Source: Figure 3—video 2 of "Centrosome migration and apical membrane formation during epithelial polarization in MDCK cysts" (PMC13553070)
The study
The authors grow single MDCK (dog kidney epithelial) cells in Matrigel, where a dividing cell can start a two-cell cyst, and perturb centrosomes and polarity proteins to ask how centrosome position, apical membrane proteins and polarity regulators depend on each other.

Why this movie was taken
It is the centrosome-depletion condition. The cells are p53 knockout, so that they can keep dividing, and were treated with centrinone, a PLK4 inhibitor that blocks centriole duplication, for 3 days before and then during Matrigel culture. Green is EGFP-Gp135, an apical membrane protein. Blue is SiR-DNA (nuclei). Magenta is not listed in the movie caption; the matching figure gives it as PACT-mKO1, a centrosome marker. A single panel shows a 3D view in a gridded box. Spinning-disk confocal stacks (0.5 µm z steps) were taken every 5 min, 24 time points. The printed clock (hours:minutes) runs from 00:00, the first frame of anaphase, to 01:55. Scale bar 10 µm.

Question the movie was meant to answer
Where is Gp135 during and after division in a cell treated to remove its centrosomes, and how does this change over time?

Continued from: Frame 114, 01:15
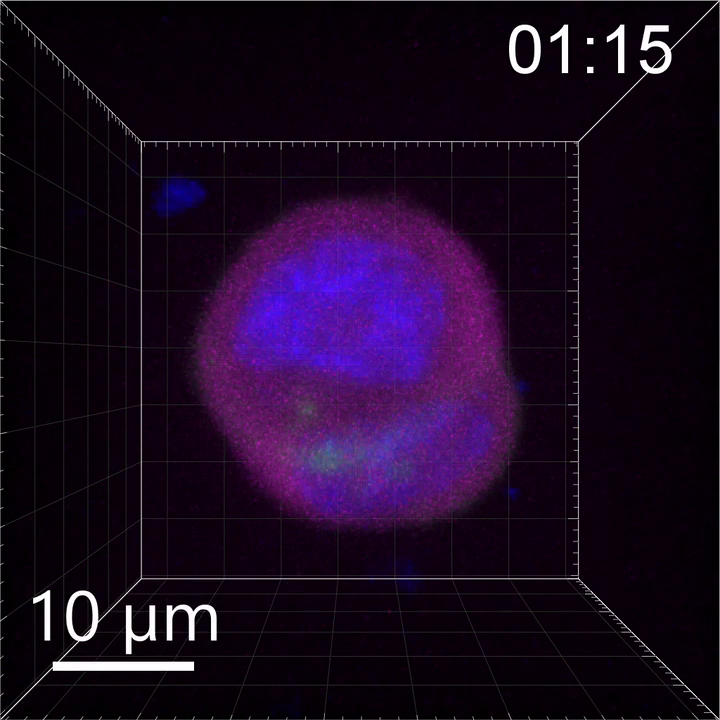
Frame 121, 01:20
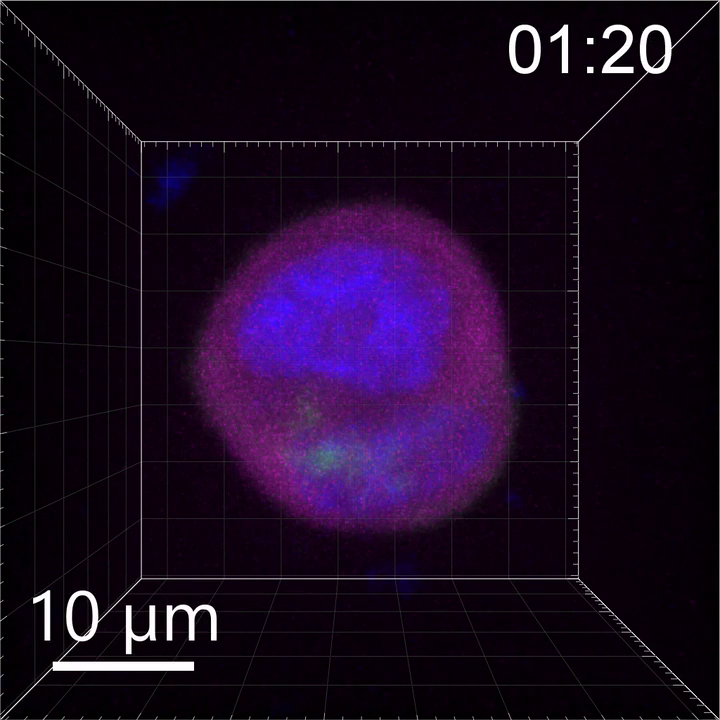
The sister pair's Gp135 site tightens and brightens. The main patch has not moved, but it shortens from about 6 to 4 µm and rises roughly a fifth to a quarter in contrast over the cytoplasm, making it the strongest so far; the tail over the smaller nucleus is weaker. Earlier changes of shape came without a comparable gain, so this looks like net accumulation as well as compaction, though one step cannot show that it will last. No dark gap marks a lumen.

The second pool is no longer a discrete spot but a faint streak about 2 µm long, running between the larger nucleus and the patch. An endosomal cluster breaking into separate carriers would look like this, but it spreads both toward and away from the contact, so delivery is still not shown.

The larger daughter's shoulder has flattened and its nucleus sits about 0.5 µm nearer the contact, probably through mild cortical contraction, while the line joining the nuclei turns another 3° or so. The nucleus's dim centre persists, consistent with a nucleolus. PACT-mKO1 remains without a focus at either Gp135 pool.

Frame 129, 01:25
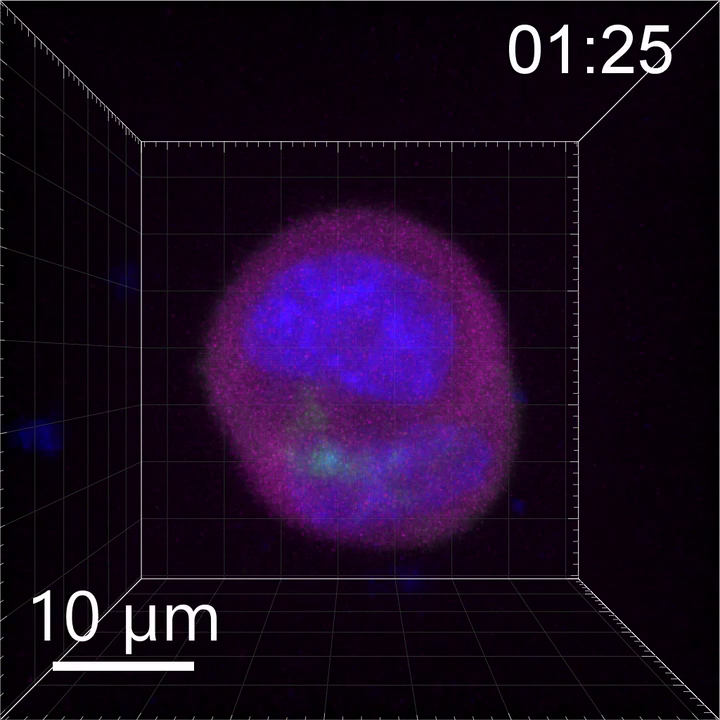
The sister pair keeps its Gp135 site in place and goes on strengthening it while the cells shift around it. Both nuclei move about 0.7–1.2 µm toward the smaller daughter's outer end, yet the main patch barely moves, so it now sits closer to that nucleus's contact-facing edge. Attachment to the interface, rather than to the nucleus, would explain this, though a small tilt could mimic it. The patch is again brighter and shorter, under 4 µm long; a second step of joint brightening and tightening goes beyond the earlier changes of shape. It also lies under 4 µm from the line joining the nuclei, which keeps turning slowly. No dark gap marks a lumen.

Weak Gp135 shoulders have appeared on both sides of the patch, so the zone is not a single spot. The second pool remains a faint streak in the larger daughter, still about 3 µm away. It has not merged, so a lasting endosomal store is plausible but delivery remains unproven.

The larger daughter's flank on the patch side draws in by almost 1 µm and the doublet lengthens slightly, probably through mild cortical contraction. PACT-mKO1 shows no focus beside either pool.

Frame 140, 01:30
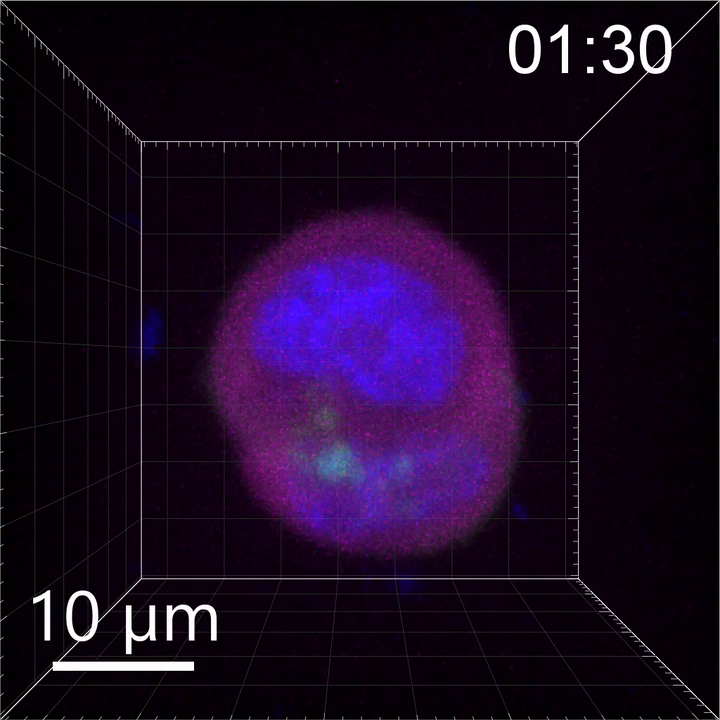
The sister pair is strengthening its Gp135 site: the main patch is brighter and rounder, about 3.3 by 2.6 µm, continuing the gains of the preceding stacks. This makes net accumulation more likely than a passing change of shape, although no dark gap marks a lumen. The patch shifts about 0.6 µm, but the larger nucleus and the doublet's outline move similarly, so it is mostly carried along with the cells. The line joining the nuclei turns a further 4°, leaving the patch about 3 µm from it.

In the larger daughter, the streak has regathered into a spot at its contact-facing end, while the part nearer the nucleus fades. Carriers collecting toward the contact would do this, but the spot is still about 3 µm from the patch, so fusion is not shown. A small Gp135 spot also stands out from the former tail, 4–5 µm along the smaller nucleus's edge. It could be a secondary contact site or an endosome in that daughter.

The larger nucleus's contact-facing notch has deepened again, so its shape is still fluctuating. PACT-mKO1 shows no focus at any Gp135 spot.

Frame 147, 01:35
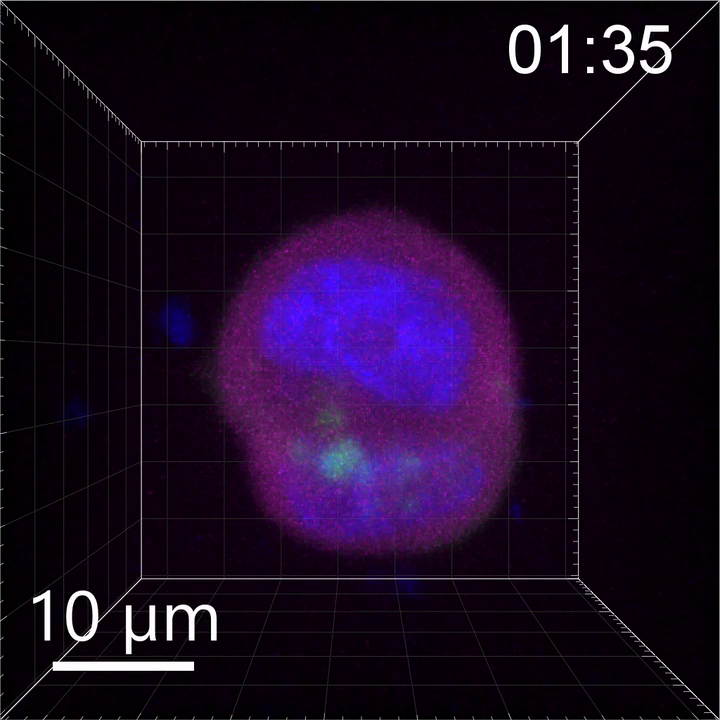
The sister pair is still building up its main Gp135 site, which is brighter by more than a tenth over the cytoplasm and nearly 3 µm across. The continued run of gains further supports net accumulation, though no dark gap marks a lumen. The patch, its neighbouring spots and the larger nucleus all move about 0.5 µm, so the site is again mostly carried along with the cells, while the line joining the nuclei turns another 6° in the same sense. The pair is therefore rotating persistently in projection, and the patch now lies less than 3 µm from that line.

The smaller pools persist without merging. The spot in the larger daughter remains about 3 µm from the patch, and the one along the smaller nucleus's edge survives into a second stack, making noise less likely. On the patch's matrix side, a third faint spot is clearer. Gp135 may be concentrating at one dominant site with satellite endosomes or contact patches around it.

The flank near the patch is more indented where the daughters meet, probably through cortical contraction, and a faint Gp135 fringe on the outer edge shows surface clearance is incomplete. PACT-mKO1 shows no focus at the growing patch.

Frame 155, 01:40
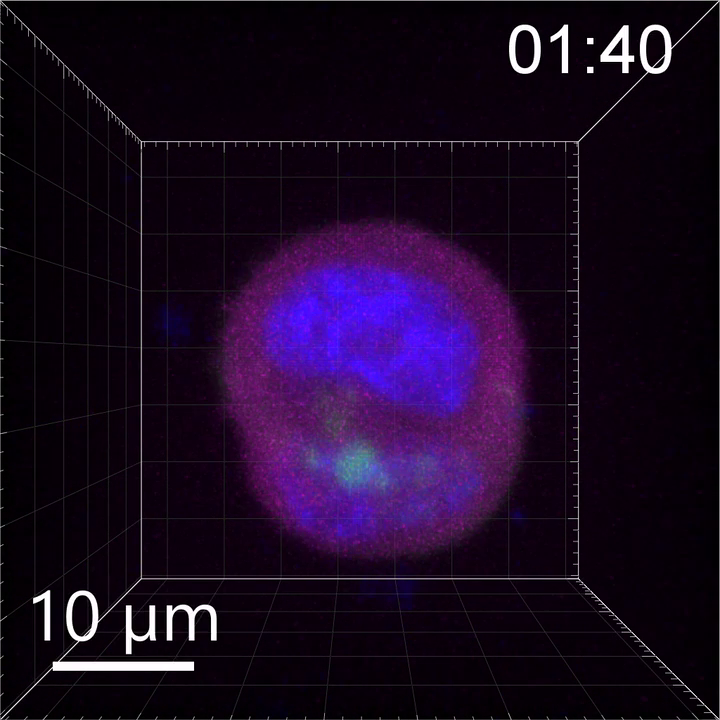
The sister pair keeps enlarging its dominant Gp135 site while moving it toward the middle of the contact. The patch's peak is level, but it is broader, 3–4 µm across, and the area of strong signal has grown, so accumulation has not stopped. It shifts more than 1 µm along the contact, away from the nearby matrix, several times as far as the larger nucleus, and now lies about 1 µm from the line joining the nuclei. The site may slide within the interface, or the turning contact may be tilting. No dark gap marks a lumen.

The faint spot on the patch's matrix side is sharper and moves with it, and a small Gp135 extension appears on the opposite side. Contact-associated patches or docked endosomes would fit. In the larger daughter, the second pool has stretched into a streak with two weak spots, about 3 and 5 µm from the patch, so it reaches back toward the nucleus and no transfer is shown.

The indented flank fills out and the larger daughter's outer end draws in by about 0.7 µm, rounding the doublet, probably through cortical relaxation and contraction. PACT-mKO1 shows no focus at the patch.

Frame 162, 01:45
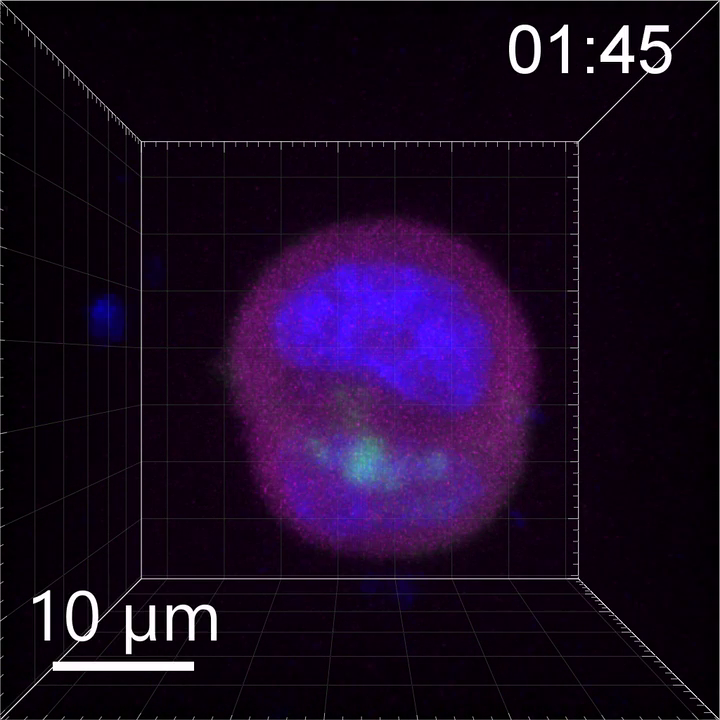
The sister pair is strengthening a row of Gp135 foci along the contact, with one still dominant. The main patch is rounder, clearly brighter, and shows no dark gap. The spot about 5 µm along the smaller nucleus's edge, weak at 01:40, is also brighter, and dimmer Gp135 nearly joins it to the patch; with the spot on the matrix side, the row's peaks span about 8 µm. Because the spot lines up with the others and has recurred near the same place since 01:30, a secondary contact site is now somewhat more likely than a free endosome, though docked endosomes would look similar. Without a centrosome focus, delivery may be less restricted to one point, but this movie alone cannot show that.

The patch shifts about 0.4 µm, no farther than the larger nucleus and outline, so the larger slide seen at 01:40 did not continue; it stays within about 1 µm of the line joining the nuclei. The larger daughter's pool keeps its two weak spots at unchanged strength, and transfer to the contact is not shown. A faint Gp135 fringe on that daughter's outer edge means surface clearance remains incomplete. PACT-mKO1 has no focus at any Gp135 spot.

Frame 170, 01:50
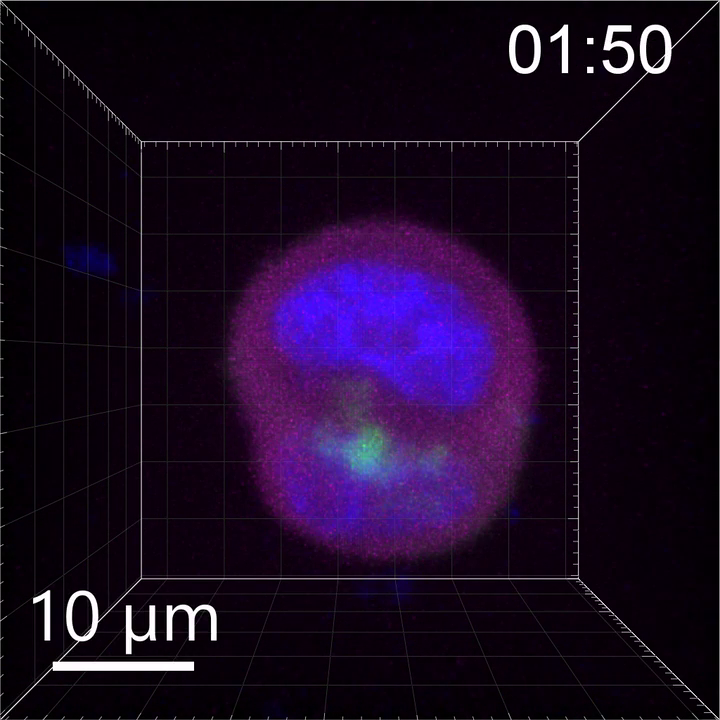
The sister pair goes on gathering Gp135 at its dominant site. The main patch is about a tenth brighter over the cytoplasm, and this is a gain in Gp135 signal itself, whatever its overlap with SiR-DNA. The spot along the smaller nucleus's edge is unchanged in strength, while the one on the matrix side has broadened and almost joins the patch. Material exchanging within one apical zone would fit, as would separate contact patches growing together or docked endosomes shifting position. No dark gap marks a lumen.

The main patch moves about 0.5 µm off the smaller nucleus toward the larger daughter, although the larger nucleus and doublet outline barely shift. The interface may be bowing or tilting, or the patch may be moving within it. In the larger daughter, the nearer of the pool's two weak spots can no longer be told apart from the patch, leaving the farther one about 5 µm away near the nucleus. The nearer carriers could have joined the site, but the patch's approach and overlap would look the same.

The Gp135 fringe on the outer edge beyond the contact's far end is essentially unchanged. PACT-mKO1 shows no focus at the patch.

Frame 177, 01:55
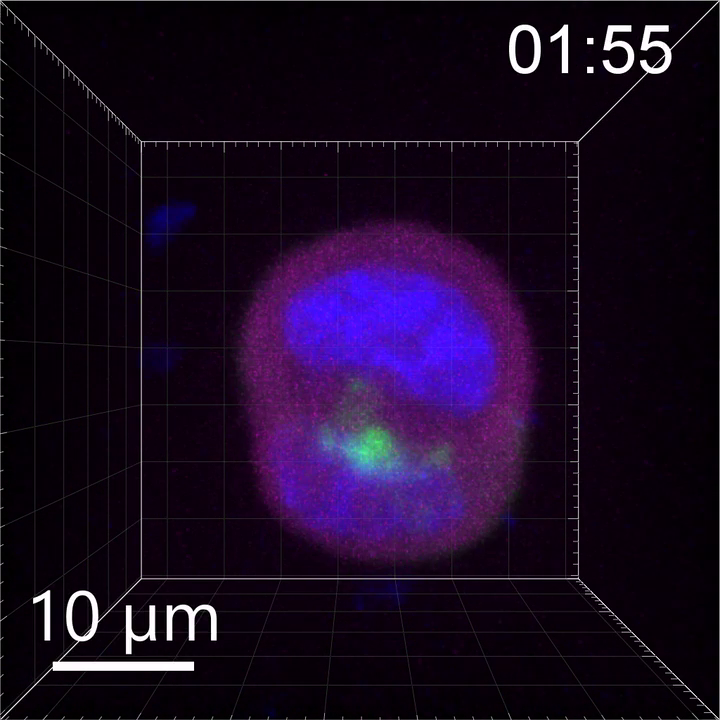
The sister pair ends the sequence with its strongest Gp135 accumulation yet, still without a visible lumen. The main patch is about a quarter brighter over the cytoplasm than at 01:50, the largest gain between stacks, about 3–4 µm across and brightest at its centre. Continued apical delivery is the likely cause, although clustering of protein already at the contact would also fit. The patch now lies almost on the line joining the nuclei, which has turned by about 50° since 00:50; contact rotation and movement along the interface could both have centred it.

The flanking spots brighten too, supporting one dominant site with satellites. In the larger daughter, the second pool shows a small spot near the nucleus, with haze reaching almost to the patch. Endosomal carriers could make this pattern, but no transfer is seen. A faint outer Gp135 fringe persists near the smaller daughter, so clearance is incomplete after nearly two hours.

The doublet's matrix-facing flank near the patch draws in slightly, probably through cortical contraction. PACT-mKO1 shows no focus, so Gp135 built up here without a detectable centrosome. In the matching p53-knockout cell without centrinone, Gp135 already lined the contact by 00:45, so this single pair suggests slower concentration.

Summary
An MDCK cell dividing in Matrigel normally moves Gp135 from its matrix-facing surface to the contact between its daughters, making the first apical site. At 00:00 this centrinone-treated cell was in anaphase, with faint Gp135 at its outer edge and diffuse PACT-mKO1. The 00:05 and 00:10 views repeat that stack, so early furrow timing is lost. The outer Gp135 strip strengthened at 00:15; a first streak lay between the lobes at 00:20 and a line ran along the contact by 00:25–00:30. It gathered into a band near one matrix-facing end by 00:35. Its peak then rose only slowly to 01:10 while its bright area grew; from 01:15 it brightened and tightened, ending at 01:55 as the strongest spot, 3–4 µm across with smaller satellites. Meanwhile the nuclear axis turned by about 50° and the patch went from nearly 7 µm off that axis at 01:00 to almost on it. No lumen opened, and no persistent PACT-mKO1 focus appeared.

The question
Gp135 began at the outer surface (00:00–00:15), entered the contact at 00:20–00:25, lay off-centre until about 01:05, and became concentrated near the middle of the contact by 01:40–01:55. Traces remained on the outer surface to the end. In the p53-knockout companion movie without centrinone, two PACT foci are obvious; Gp135 forms a bright cloud at each from 00:10, the clouds move inward, and a strong line fills the contact by 00:45. Here the paired clouds are missing and compact accumulation comes much later. So Gp135 can reach the contact without a detectable centrosome, but this pair suggests it is gathered less directly and concentrated more slowly. One doublet per condition, with display scales that may differ, cannot settle the size of the effect, and diffuse PACT-mKO1 does not exclude a dim centrosome.

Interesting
First, the larger daughter held a faint Gp135 pool in its nuclear hollow from 00:35. Its distance from the patch fell from 8 µm at 00:40 to 3 µm at 01:05, then stayed near that distance, later stretching back toward the nucleus. It may be recycling endosomes that gather and travel weakly without a centrosome. I am moderately sure it is real and continuous, less sure it is intracellular. Rab11 co-imaging and photoconversion of tagged Gp135 would test this.

Second, the patch became central as the pair rotated. Either the site slid along the contact or rotation and tilt brought it there. The change in projection is clear, its cause is not. A contact marker such as E-cadherin, with three-dimensional tracking, would separate these.

Third, early contact Gp135 was continuous with the surface-bearing lobe that folded in at 00:20–00:25, so some may have arrived along the surface rather than by vesicles, with later growth needing delivery. My confidence is low. Blocking endocytosis during cleavage, or labelling surface Gp135 before division, would test it.

